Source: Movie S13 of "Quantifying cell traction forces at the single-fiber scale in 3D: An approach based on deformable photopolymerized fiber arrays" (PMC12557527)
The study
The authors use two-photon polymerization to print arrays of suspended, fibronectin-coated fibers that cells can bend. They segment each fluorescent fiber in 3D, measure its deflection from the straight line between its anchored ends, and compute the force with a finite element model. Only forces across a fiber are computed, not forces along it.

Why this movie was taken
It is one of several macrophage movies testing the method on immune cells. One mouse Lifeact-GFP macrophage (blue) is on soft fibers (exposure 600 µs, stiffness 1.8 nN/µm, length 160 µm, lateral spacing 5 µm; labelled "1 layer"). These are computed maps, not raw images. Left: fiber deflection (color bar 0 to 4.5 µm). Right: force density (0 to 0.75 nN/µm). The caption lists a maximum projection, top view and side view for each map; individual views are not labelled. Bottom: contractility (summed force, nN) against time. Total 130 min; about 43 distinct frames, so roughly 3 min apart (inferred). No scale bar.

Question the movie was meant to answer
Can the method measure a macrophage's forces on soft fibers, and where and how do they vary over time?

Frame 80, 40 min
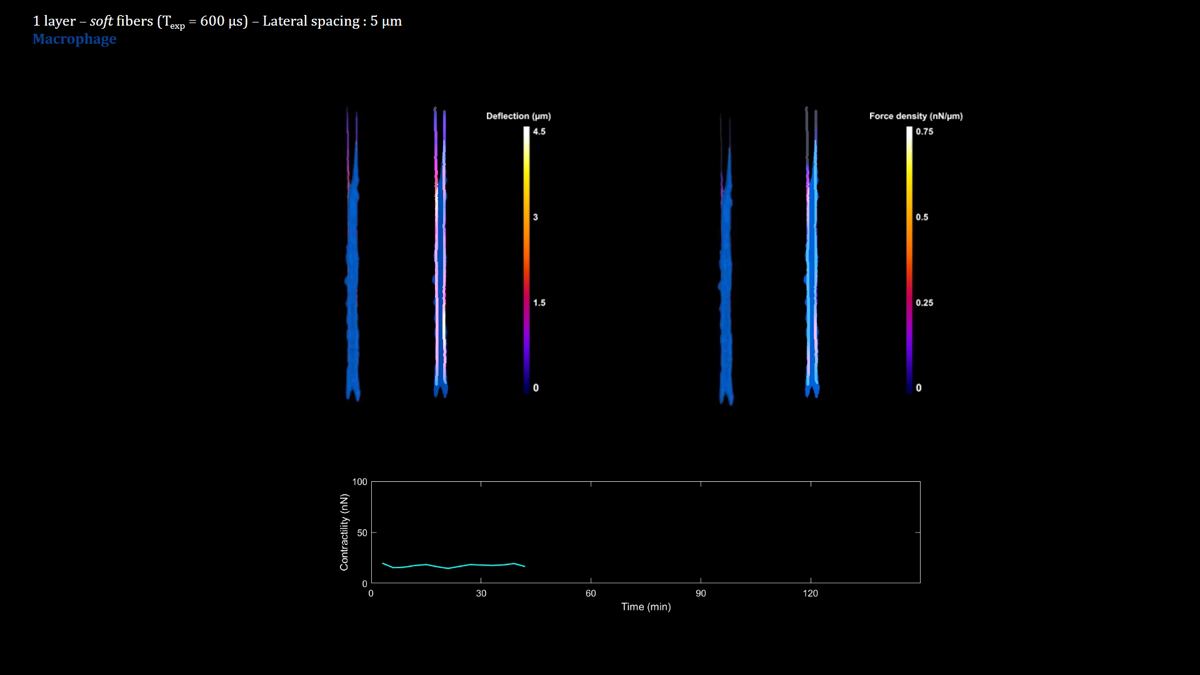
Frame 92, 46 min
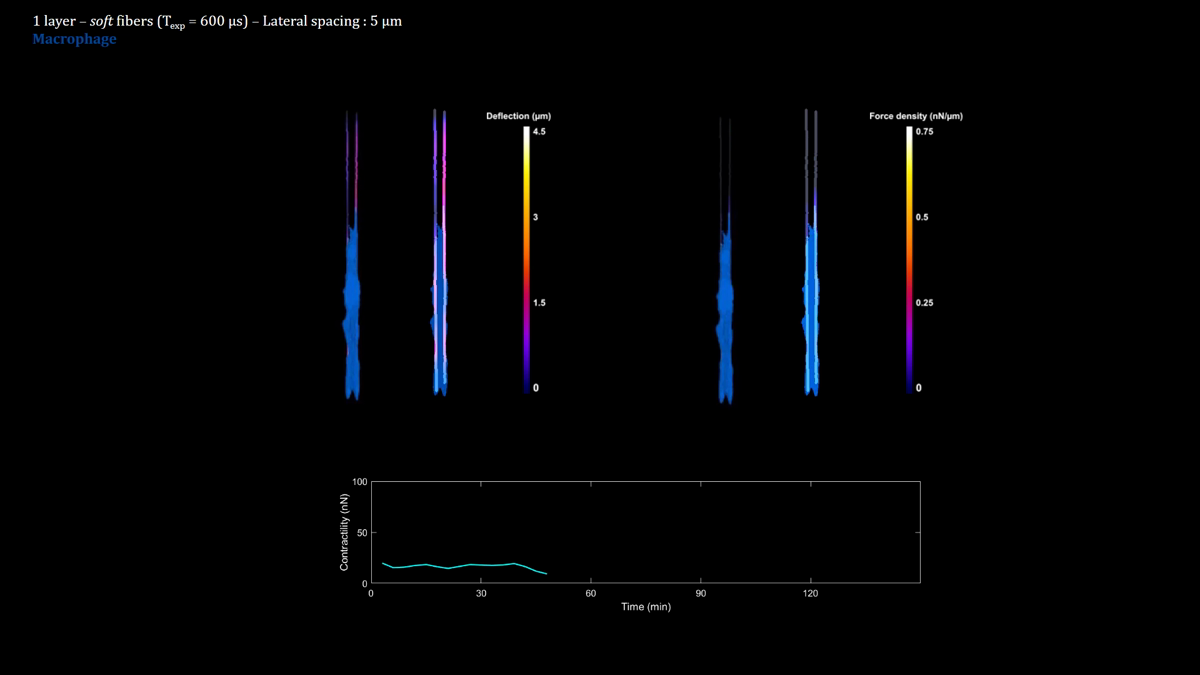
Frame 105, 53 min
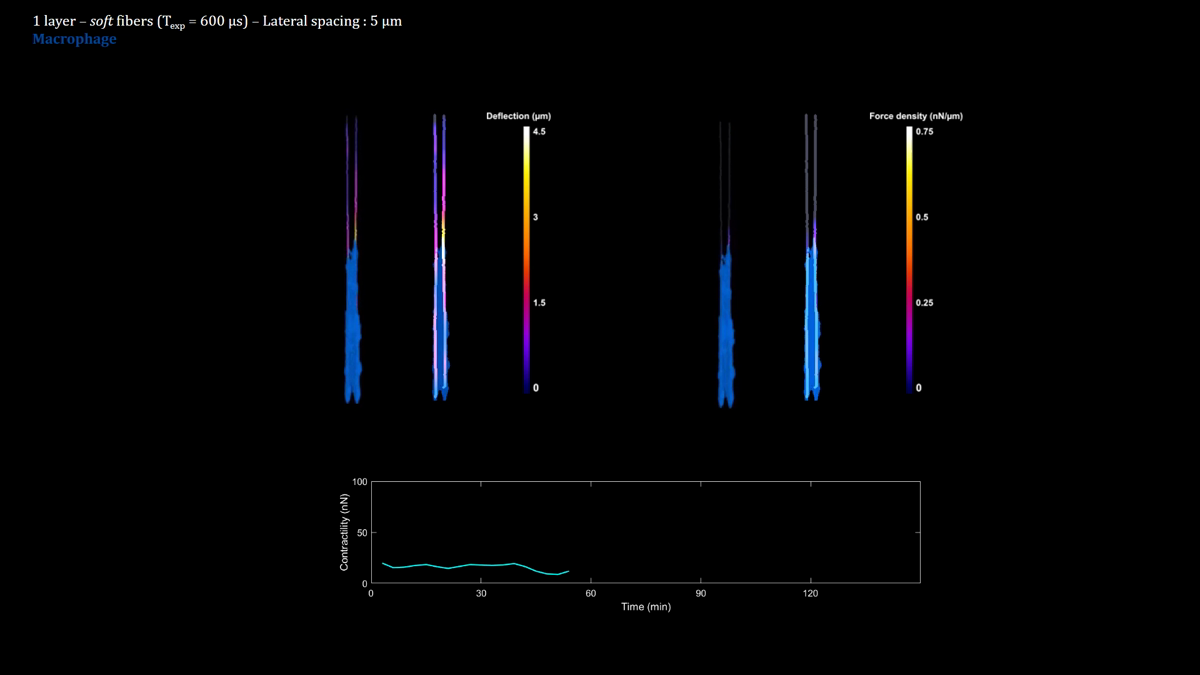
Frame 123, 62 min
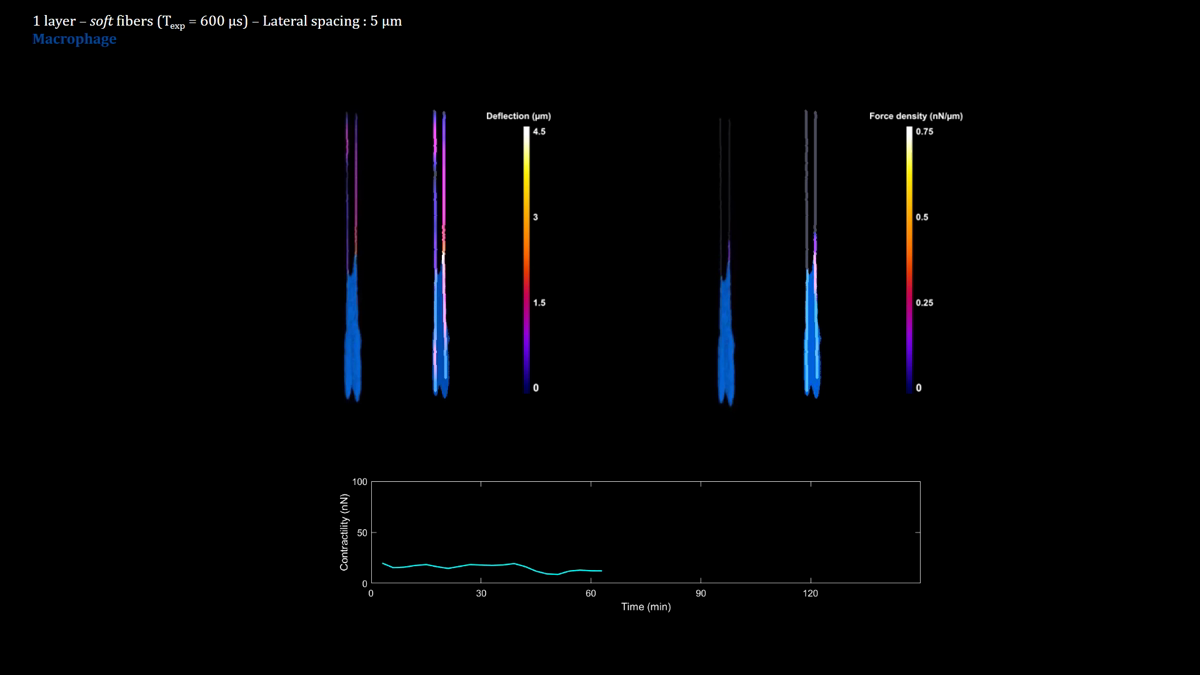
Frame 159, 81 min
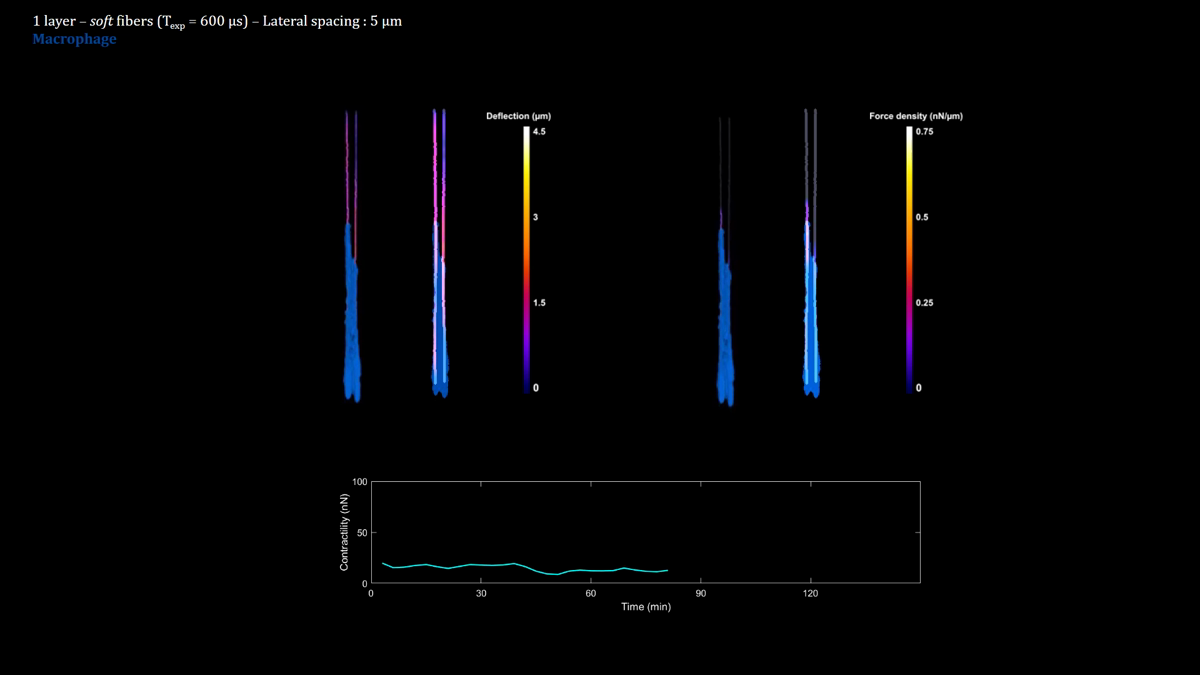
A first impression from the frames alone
The macrophage spreads the fibers with its body while drawing them together with its arms. Seen: the fibers bow out to about 5.5-6 µm beside the thick body, and this bow travels with the body toward the fork. By 53-62 min the same fibers are drawn to about 4 µm near the retracting end. Inference: the nucleus and packed cytoplasm may wedge the fibers apart, so the cell carries two opposite loads at once. An unsigned contractility would then add pushing to pulling, and part of the recovery after 51 min need not be contraction. Active actin-driven pushing is another possibility.

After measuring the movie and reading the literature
Macrophage body may wedge two fibers apart
In one macrophage on two soft fibers, the fibers bow outward by a few tenths of a micrometre beside the thick part of the cell as it moves, while nearby they are drawn together, which suggests that the cell pushes and pulls at once, although no other movie repeats this.

A macrophage stretched along two very soft fibers, printed 5 µm apart, has a thick body and thinner arms. I traced both fibers and the cell outline through the 43 time points of Movie S13. This is one cell, and no other movie repeats its condition.

What is seen. For the first half hour the fibers are held closer than 5 µm. From 39 min the thick body slides toward the fork and a local widening goes with it. Peak separation is 4.7 µm at 39 min, passes 5 µm at 45 min and reaches 6.0 µm at 60 min. In 6 of 6 frames from 45 to 60 min the same fibers are narrower toward the retracting end, down to 3.75 µm. In 6 of 6 frames from 39 to 54 min the separation at the body lies 0.44-0.67 µm above the chord between points 22 µm either side, with both fibers outward. The spread near the fork later falls back.

What speaks against it. Each fiber shifts by about one voxel. Cell-free stretches average 0.09 ± 0.15 µm but reach 0.41 µm. At 30 min the chord excess at the body is negative, and at 54 min bow and body are 15 µm apart. My first body tracker found nothing for 39-54 min (p=0.71), and the window was then narrowed, so the later p values of 0.01-0.03 are optimistic. Drawn fiber width, meant as a bleed-through test, was mixed.

Other movies. On 10 µm spacing, fibers beside the widest body show no such bow. On stiffer 5 µm fibers, widening of one pair looks like a shared fiber pulled aside. The fourth macrophage movie was only viewed.

What is inferred. A tense fiber pulled only inward cannot rise above its own chord, so I infer an outward load of about 2 nN per fiber from the paper's tension. Whether nucleus, packed cytoplasm or an actin pool pushes is untested: there is no nuclear label, and actin intensity is lost in the mask. The supplement shows that contractility sums absolute components, so outward load would be added to pulling. The further idea that pushing explains part of the recovery after 51 min is not supported.

Literature. I found no mention of pushing in the paper. Outward pushing by the leukocyte body is known for dendritic cells under agarose, and cancer cells push and pull collagen. What remains is a new case of a known kind: one adhesive macrophage, two fibers, apparently both signs at once.

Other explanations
A. Segmentation or Lifeact-GFP bleed-through beside a thick cell (about 0.2). For: one-voxel shift at the thickest part; drawn width larger in 4 of 6 frames in the force map. Against: far-red fiber label, width smaller in 6 of 6 in the deflection map, GFP between fibers should bias centroids inward, and no bow at the S14 body. Not excluded without raw stacks.
B. Release of inward pull (about 0.05). For: separation rises broadly as the cell retracts, and at 39-42 min the bow is still below 5 µm. Against: release alone cannot exceed the chord.
C. Fixed non-parallel fibers near the fork (under 0.05). Against: the bow travels and the fork spacing goes up and then down.
D. Outward pull by adhesion to the wall or an undrawn neighbour (about 0.05). The mask extends only slightly beyond the fibers in mid-span; near the fork the wall could contribute.
E. Active actin-driven pushing as in dendritic cells (about 0.3, given a real load). Not testable: actin intensity is lost in the mask.
F. z tilt or rendering (under 0.05). Against: the top ends largely hold their spacing; z is not available.

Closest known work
Nearest opened: PMC12307229. Dendritic cells under agarose push beads outward, most strongly above a central actin pool, and passage of the nucleus sustains the deformation. Same: a leukocyte body locally and transiently dilates its surroundings. Left as new: an adhesive macrophage between two open fibers, with inward pulling on the same fibers at the same time, in one cell.
PMC9098560 (opened): bladder cancer cells both push and pull collagen fibers; not leukocytes, no body-locked bow of single fibers.
PMC11338266 (opened): cancer cells crossing compliant hydrogel channels, with pulling and pushing forces on the nucleus.
PMC9443471 (opened): mesenchymal cells on suspended fibers; inward fiber deflection in the passages found.
PMC9376816 (listing only): nucleus bypasses slender obstacles with little resisting force, which argues against a stiff nuclear wedge.
PMC12889812 (listing only): neutrophil central actin exerts expansile forces in zebrafish; preprint.

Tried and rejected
First automatic body tracker: followed the cell edge, -0.10 px and p=0.71 for 39-54 min; replaced by a narrower window chosen after seeing the result. Row-by-row correlation of separation with cell width: 0.20 to 0.78 (D mask), -0.64 to 0.69 (L rendering), not usable. Signed loads from double derivatives: outward share 0.40-0.60 at 45-63 min against 0.13-0.33 before 39 min at the widest smoothing, but no clear rise matching the 51-60 min recovery, and noise pushes the share toward 0.5. The claim that part of the recovery is pushing is therefore not supported. Fiber width as a bleed-through test: mixed, does not decide. White fibers under the cell were not read as 4.5 µm deflection, since pixel values suggest the blue cell is added to the fiber color.

